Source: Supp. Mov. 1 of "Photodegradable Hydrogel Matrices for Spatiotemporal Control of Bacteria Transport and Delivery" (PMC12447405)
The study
The authors form light-degradable poly(ethylene glycol) hydrogels inside a microfluidic channel (250 µm wide, 8.3 µm high) between a nutrient source well and a nutrient-poor sink well, degrade chosen areas with patterned 365 nm light, and film bacteria in the device.

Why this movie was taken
It is part of validating the device. Hydrogel next to the sink well was fully degraded to liquid (168 mJ/mm2; the text describes a 140 µm × 140 µm square), leaving intact hydrogel beyond it. Nutrient broth (TSB) in the source well had about 24 h to form a gradient before bacteria were added to the sink well. Bacillus subtilis expressing GFP appear green; the hydrogel is not stained. Single panel, widefield fluorescence, 20× objective. A white arrow marks the hydrogel barrier; the source well presumably lies beyond it, to the left. The printed clock runs from 0.0 to 21.1 s, about 0.1 s per frame. No scale bar is visible.

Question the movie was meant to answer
How do the bacteria move and distribute in the liquid region, and what do they do at the hydrogel barrier?

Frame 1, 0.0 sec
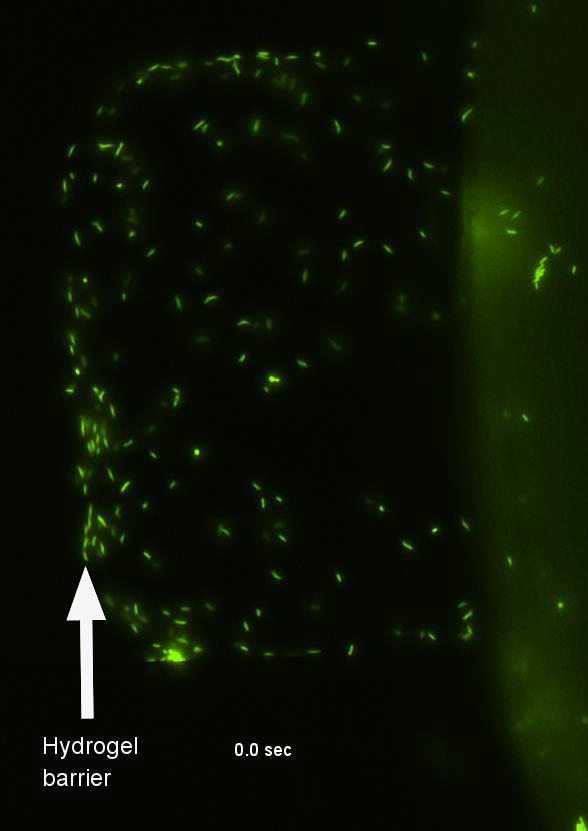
The system is a population of *Bacillus subtilis*, rod-shaped bacteria that swim with bundles of rotating flagella and reorient by tumbling. Chemoreceptors compare attractant levels over time and lengthen runs toward richer medium. Small TSB nutrients should diffuse through the intact PEG gel, whose mesh is normally far too fine for a micrometre-wide cell, so cells entering from the sink well should sense food they cannot reach. The movie probes whether they swim freely in the liquid and whether the gel stops them.

The GFP-expressing cells have already colonised the degraded region, with individual rods scattered through the interior and others in the sink well, where out-of-focus fluorescence probably comes from cells in deeper fluid. They are denser beside the barrier, many lying roughly parallel to it, and none is evident in the gel beyond. This fits exclusion by the gel and perhaps attraction to nutrients, but cells also line the two lateral borders, and swimming rods commonly become trapped along surfaces without chemotaxis. Varied orientations and focus suggest cells spread through the channel's shallow depth. A bright clump at a lateral border is probably aggregated or adhering cells. One frame cannot show which cells are motile.

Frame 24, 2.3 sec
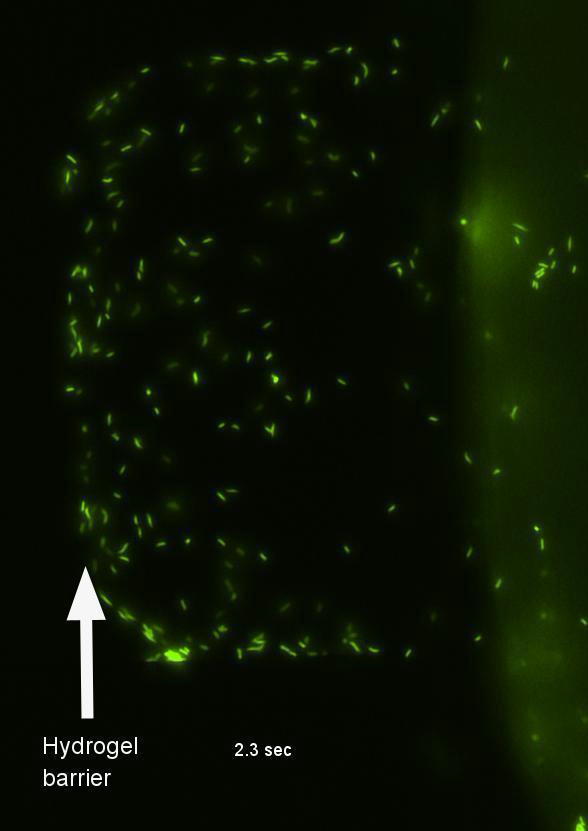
Most *B. subtilis* cells are actively swimming, and the fast ones in the open liquid run mainly toward the gel. Almost every rod has a new position within a few tenths of a second, while a few neighbours stay put, so flagellar propulsion explains it rather than drift or Brownian motion. Of 50 fast interior runs followed, 39 head gelward; slow cells among them are not carried along, which argues against fluid flow. Chemotaxis would produce this bias, but so would swimmers entering from the sink well and spreading inward.

The barrier population is mobile rather than a settled layer. The dense group just sink-side of the gel thins as its rods slide along the gel face, round the adjoining corner and up against the lateral clump by 2.3 s; single rods can be followed through this stream. Contact and hydrodynamic drag turn swimmers along a surface, so gel-edge enrichment cannot be credited to chemotaxis alone.

The lateral clump stays fixed, supporting adhesion. One bright interior cell also holds its place while its outline changes, perhaps tethered and pivoting. No cell is seen entering the intact gel.

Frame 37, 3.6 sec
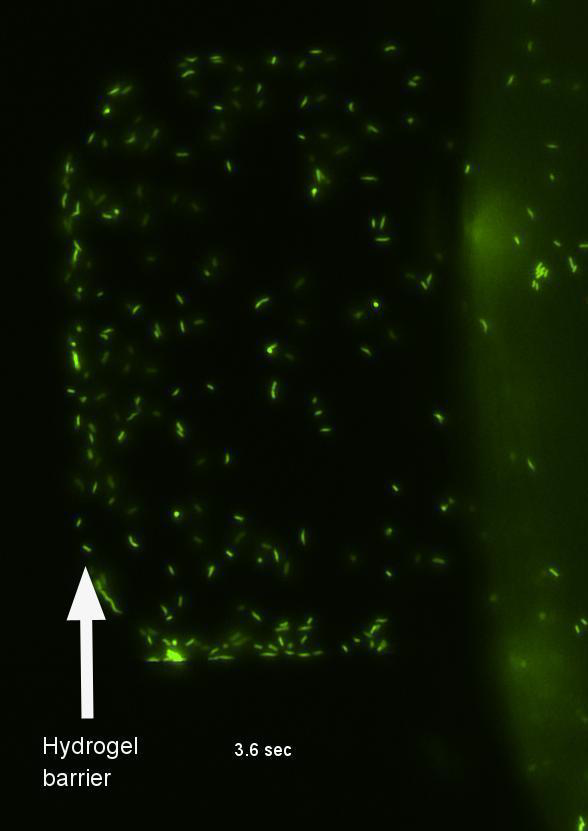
Smooth swimming now explains how the cells redistribute so quickly. One interior *B. subtilis* rod travels about ten body lengths in 1.3 s, nearly straight along its own axis and parallel to the gel face, as expected of a run driven by one coherent flagellar bundle. A second rod keeps a similar course and pace. These two run across the presumed nutrient gradient, but the population does not: 36 of 52 fast interior runs point gelward, which could be chemotaxis or continuing entry from the sink well.

Cells lining the rounded corner leave it within about 0.7 s, while others crowd the adjoining lateral border, partly extending toward the sink. The rest of the gel face stays occupied as its members change, so border enrichment looks like a balance of arrival, sliding and escape. The lateral borders are probably also undegraded gel, since the degraded square is much narrower than the channel, which would make this confinement rather than food-directed accumulation.

The lateral clump stays put, rods of the small sink-well cluster shift against one another, and the fixed interior cell changes from compact to rod-like, supporting tethered pivoting. Still no cell penetrates the gel.

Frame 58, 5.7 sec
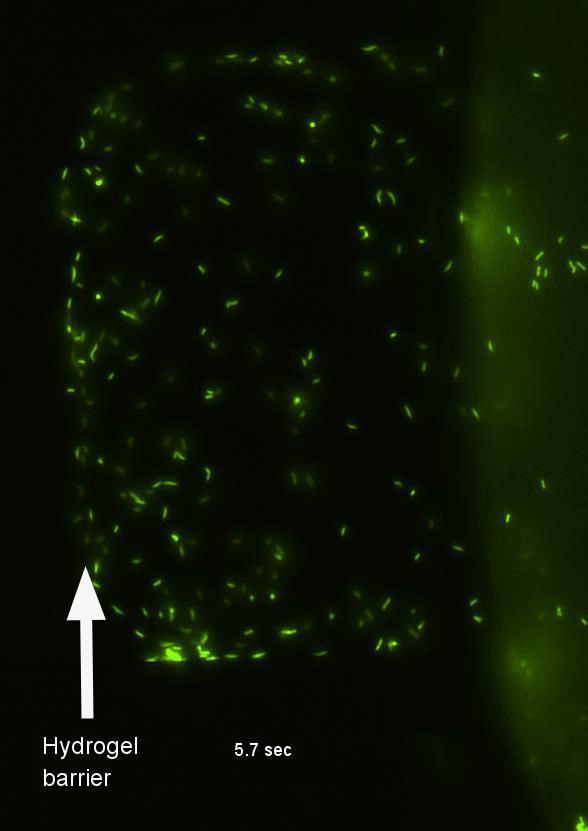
The *B. subtilis* population keeps moving cells between the borders and the interior, with 40 of 57 fast interior runs again pointing gelward. Two elongated cells lining the rounded corner by the barrier shift along it toward the adjoining lateral border within about 0.4 s, then are lost. That border's crowd first bunches partway along, then thins by 5.7 s, leaving the adherent clump and loosely spaced rods, so border crowding is transient.

Not every cell at the gel face is sliding. One rod near the arrow tip, angled into the gel, holds its place until about 5.1 s, then swings parallel to the surface and slides slowly round the corner, so it was a swimmer stalled head-on that the wall finally turned. Another, farther along the face, has pointed straight into the gel since the first frame; it pivots slightly with about half its length past the line where its neighbours slide, so it is probably lodged in or stuck to the gel surface. It does not advance.

A slow interior cell, probably the one I called tethered, drifts about two body lengths while changing apparent shape, making firm tethering unlikely; weak motility or reorienting out of plane fits better.

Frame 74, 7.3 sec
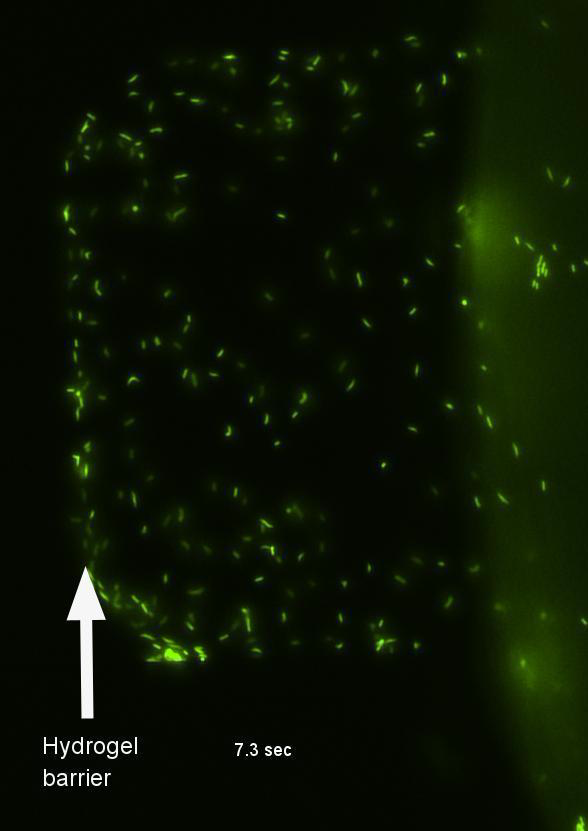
The gel corner beside the adherent clump now guides *B. subtilis* back toward the nutrient-facing surface. From about 6.6 s rods beside the clump draw out into a slanting file, and its leading cells advance along the previously sparse corner almost to the arrow tip by 7.3 s. Swimmers sliding from the clump's side therefore feed this file, the reverse of the stream seen in the first two seconds; a concave corner keeps turning them along the surface. By about 6.8 s, rods also lie nearly end to end along the gel face. Meanwhile the opposite lateral border's compact crowd disperses by 7.3 s, so trapping and escape continue on different surfaces. In the interior, 28 of 43 fast runs point gelward.

A slower minority persists. Two interior cells near the clump's border appear as round spots at 6.8 and 7.0 s, then look rod-like at about the same place. They were probably seen end-on, perhaps pressed against the channel floor or roof, before tipping flat. The slow central cell also remains nearly in place, so loose attachment is again plausible alongside weak motility. No cell enters the gel.

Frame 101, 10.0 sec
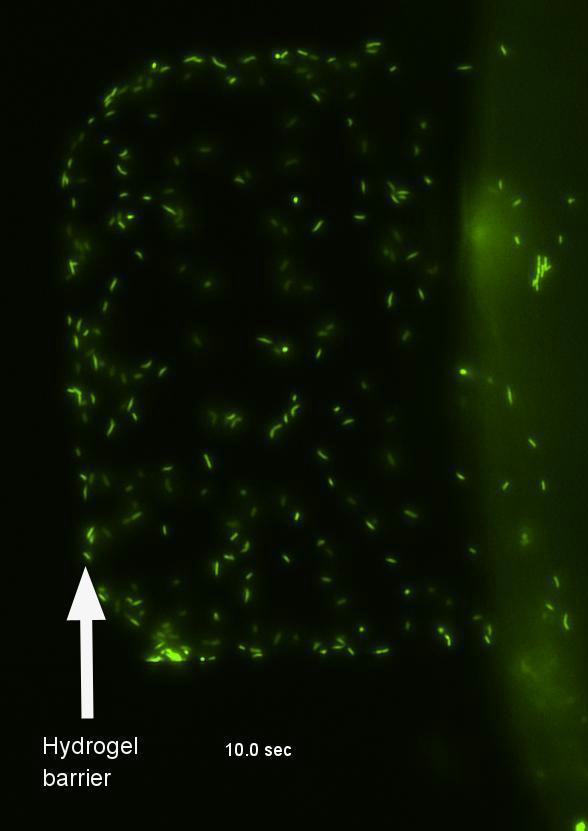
A stream of swimming *B. subtilis* now runs the length of the gel face, from the corner beside the clump to the opposite corner. Sliding rods can be followed along most of the face, and cells near it move toward the far corner about three times as often as back. That corner fills by 8.2 s, and by 10.0 s a nearly continuous file follows its curve onto the lateral border, mostly parallel to it. The corner beside the clump stays crowded until about 9.5 s, then thins, while the central gel face loosens into rods at mixed angles.

The stream ends on a border leading away from the nutrient source, so surface guidance explains it better than attraction to food. In the open liquid, however, 44 of 63 fast runs point gelward: swimmers arrive through the interior and are carried off along the walls. A round, probably end-on central cell drifts two to three body lengths gelward by 8.6 s; if it is the slow cell noted earlier, firm attachment is again unlikely. The clump stays fixed, whereas the loose sink-well cluster gathers into side-by-side rods. No cell is seen crossing into the gel.

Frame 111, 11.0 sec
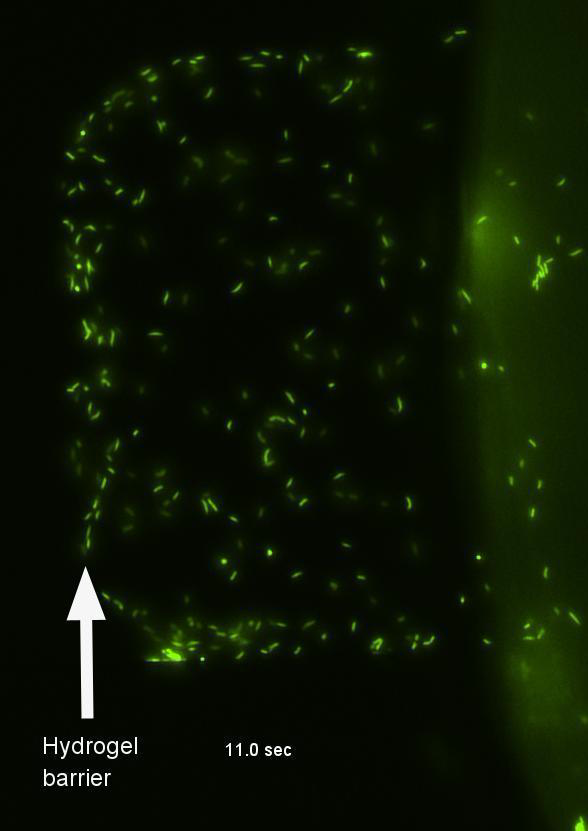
Swimming *B. subtilis* keep exchanging between the gel face and the borders. The file around the corner furthest from the adherent clump persists until about 10.8 s, then breaks into loosely spaced rods by 11.0 s. Meanwhile, neighbouring cells gather into a curved band along the gel face by 10.7-10.8 s, then split into small groups. Near the arrow tip, rods line up nearly end to end at 11.0 s, slanting off the gel face as if joining or leaving it; their direction is unresolved. Cells also collect from 10.7 s beside the clump, spreading sinkward along its border, so crowding again isn't specific to the nutrient-facing surface.

In the interior, several rods stay near one another for the whole second while their arrangement changes from a line to a loose ring. Curved outlines suggest tight turning, perhaps the hydrodynamic circling known for flagellated bacteria near solid surfaces, though bent cells or chance crossings remain possible. No cell enters the gel.

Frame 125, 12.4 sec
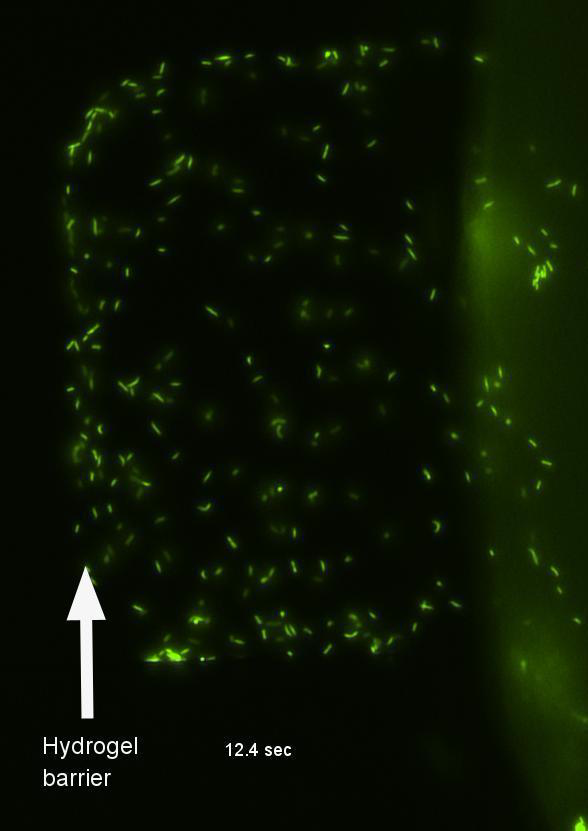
Swimming *B. subtilis* keep following the gel face. A string of rods lines its far half by about 11.7 s, tightens into an arc at 11.9 s, and is densest at the corner furthest from the clump by 12.4 s. Rods can be followed sliding along the gel into this corner at near swimming speed, and nearly four times as many moving cells leave the gel face there as enter it. Meanwhile the file near the arrow tip breaks up, and crowding beside the clump loosens into groups farther sinkward.

The interior ring now looks like a chance arrangement, not shared circling: most members scatter by 11.5 s, while one curved, changing shape stays almost in place through 12.4 s. It is probably a loosely attached cell pivoting or wobbling, perhaps the slow central cell seen earlier. Another rod creeps roughly three body lengths sinkward along its axis in about 0.9 s, so swimming speeds differ between cells. Neither represents the fast swimmers, 40 of 58 of which run gelward. Arrivals through the interior and departures around the corner would keep the gel face from filling. No cell enters the gel.

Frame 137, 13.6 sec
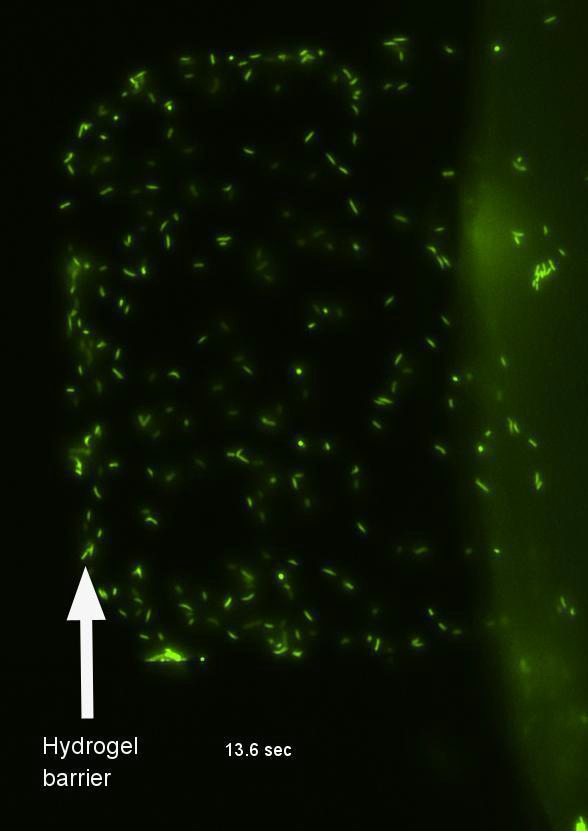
The crowded corner furthest from the clump releases its *B. subtilis*. The arc of cells holds until about 12.8 s, spreads along the adjoining lateral border by 13.0 to 13.4 s, and is reduced to small groups by 13.6 s. Farther sinkward on that border, rods form a curved string leading into the liquid. They probably are cells peeling off the wall, though a chance alignment is possible. Meanwhile a short file re-forms along the gel face near the arrow tip by 13.4 s. Cells thus keep being captured and released rather than accumulating toward food.

Several interior cells look like bright, round spots, most often at 13.6 s. Few persist in place for 0.2 s, so they are probably swimmers pitching briefly upright within the shallow channel. The slow central cell shifts by about a body length or less while changing outline, keeping loose attachment plausible. A bent shape, apparently one cell, wobbles gelward about four body lengths in 1.2 s, suggesting inefficient swimming. None enters the gel.

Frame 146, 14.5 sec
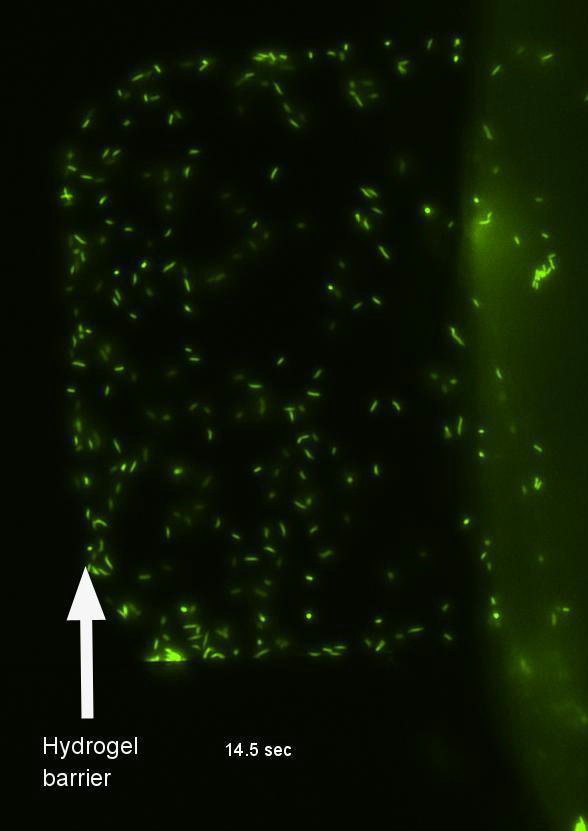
Swimming *B. subtilis* continue to circulate along the walls, with no lasting build-up on the nutrient side. The corner furthest from the clump refills into a curved file by 13.9 s and loosens again by 14.5 s, when more cells line its adjoining border out toward the sink well. Beside the clump, cells form a slanting file off the gel face at 13.8 to 13.9 s, then crowd against the lateral border, probably by sliding round the corner.

Two rods, one behind the other, run gelward along their shared axis, covering four to five body lengths between 13.6 and 14.2 s at steady spacing. They may be undivided daughters, a common arrangement in growing *B. subtilis*. They are typical of the fast interior swimmers, 35 of 48 of which head gelward in this second, a bias that chemotaxis or continued entry from the sink well could produce.

I earlier read most round spots as passing swimmers, but at least two stay near place for about 0.3 s before looking rod-like, so some are slow or loosely attached cells tipping from end-on. No cell is seen entering the gel.

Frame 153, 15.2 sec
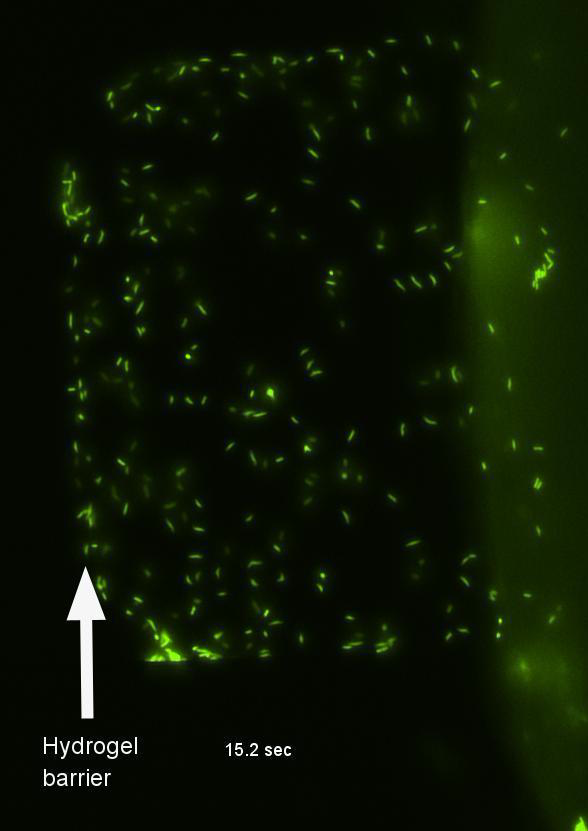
Swimming *B. subtilis* are bunching at one point on the gel face instead of spreading along it. Toward the end furthest from the clump, loosely spaced rods gather by 15.0 s into a compact group that hooks back into the liquid and persists to 15.2 s. The adjoining corner empties, leaving a curved file farther along the lateral border. Sliding cells may be jamming where their paths meet; a nutrient gradient from the source would not obviously favour such a small patch.

Near the arrow tip, a slanting file rounds the other corner at 14.8 s, then breaks up as rods crowd against the adherent clump. Its core stays fixed, so these are probably arrivals caught temporarily.

Three compact interior cells barely move for 0.6 to 0.7 s, and one near the clump's border ends up rod-like, supporting slow or loosely attached cells tipping from end-on. Another rod moves sinkward along its axis, about two body lengths in 0.5 s. None is seen entering the gel.

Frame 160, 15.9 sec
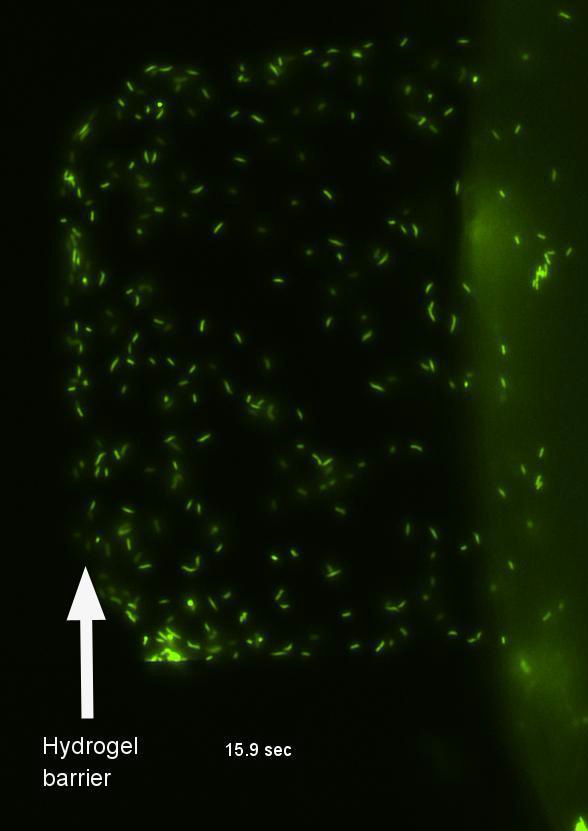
The jam of *B. subtilis* on the gel face breaks up, and surface swimming carries cells round the corner furthest from the clump again. The compact group holds until about 15.4 s, loosens by 15.6 s, and by 15.7 s a file of rods curves through the nearly empty corner, joining gel face to lateral border. Cells probably enter from both ends, since neither alone is clearly seen to supply it. The brief life of the group argues for a traffic jam rather than adhesion or a lasting nutrient-rich spot.

Near the arrow tip, rods line up along the gel at 15.3 to 15.4 s and have mostly left by 15.7 s, while those beside the clump spread sinkward and regroup around its fixed core.

The bright central cell stays round and stationary until 15.4 s; a rod then appears about one body length away, consistent with an end-on, weakly attached cell tipping flat. No cell is seen crossing into the gel.

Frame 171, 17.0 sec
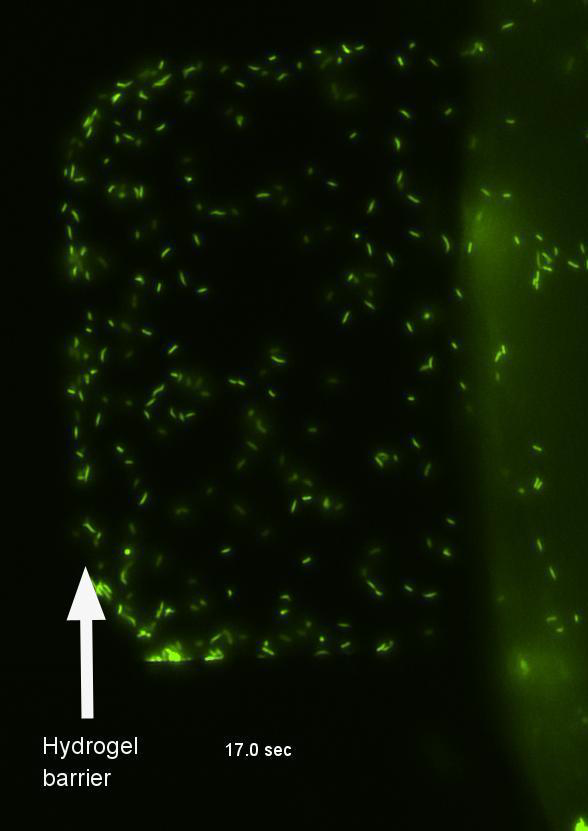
The hydrogel corner again guides crowded *B. subtilis* toward the gel face. Beside the adherent clump at 16.1 s, rods bunch, then stretch into a slanting file that advances around the corner and reaches the gel face near the arrow tip by 17.0 s, about six body lengths in 0.9 s. The group keeps together as it moves, so it consists of swimmers sliding one behind another. At the opposite corner, cells become much denser by 16.6 to 17.0 s, but here rods slide in from both the lateral border and the gel face, passing one another in nearly equal numbers. Wall-following explains this two-way traffic better than chemotaxis. In the open liquid the fast swimmers still favour the gel, with 39 of 56 runs gelward.

The sink-well cluster, compact since about 10 s, comes apart: its rods splay by 16.4 s and fewer remain by 17.0 s, suggesting weak cell-cell adhesion. Two neighbouring round spots mid-interior at 16.4 s give way to rods by 16.8 s, consistent with end-on cells tipping flat. No cell is seen entering the gel.

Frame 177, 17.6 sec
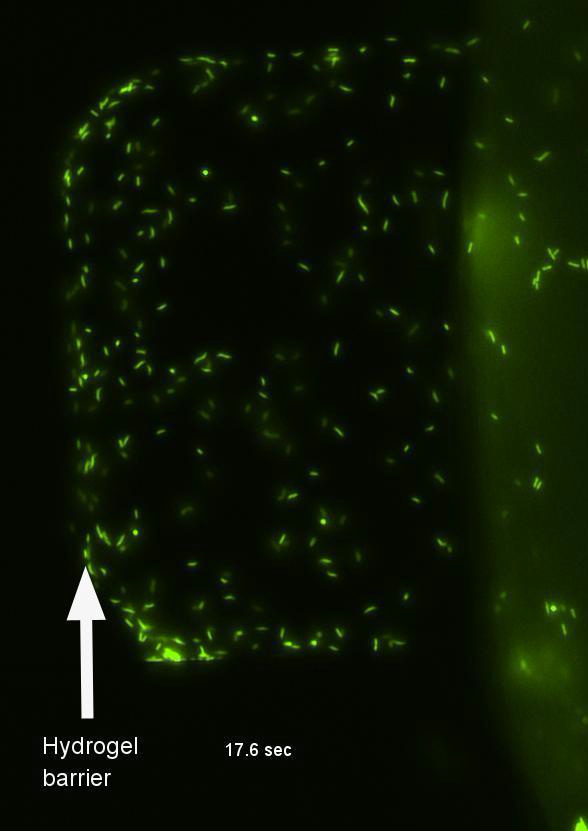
The *B. subtilis* population still turns over fastest along the walls, while interior cells swim at very different speeds. The group that reached the gel face near the arrow tip stays bunched until about 17.2 s, then strings out as its rods slide onward along the gel just beyond it by 17.3 s. Other cells refill the slanting file beside the clump. At the opposite corner, scattered rods tighten into a nearly continuous file by 17.4 to 17.5 s, with rods entering from both sides.

In the interior, one rod runs gelward along its axis at a steady pace, about four body lengths in 0.6 s. Two neighbours travel in opposite directions across the presumed gradient, one covering roughly half the other's distance. Across all fast interior swimmers the shared direction is clear, with 32 of 41 runs gelward, as expected of chemotaxis or of cells spreading inward from the sink-well opening. A dim cell nearby barely shifts throughout; it is probably weakly attached to the channel floor or roof, outside the focal plane. None is seen entering the gel.

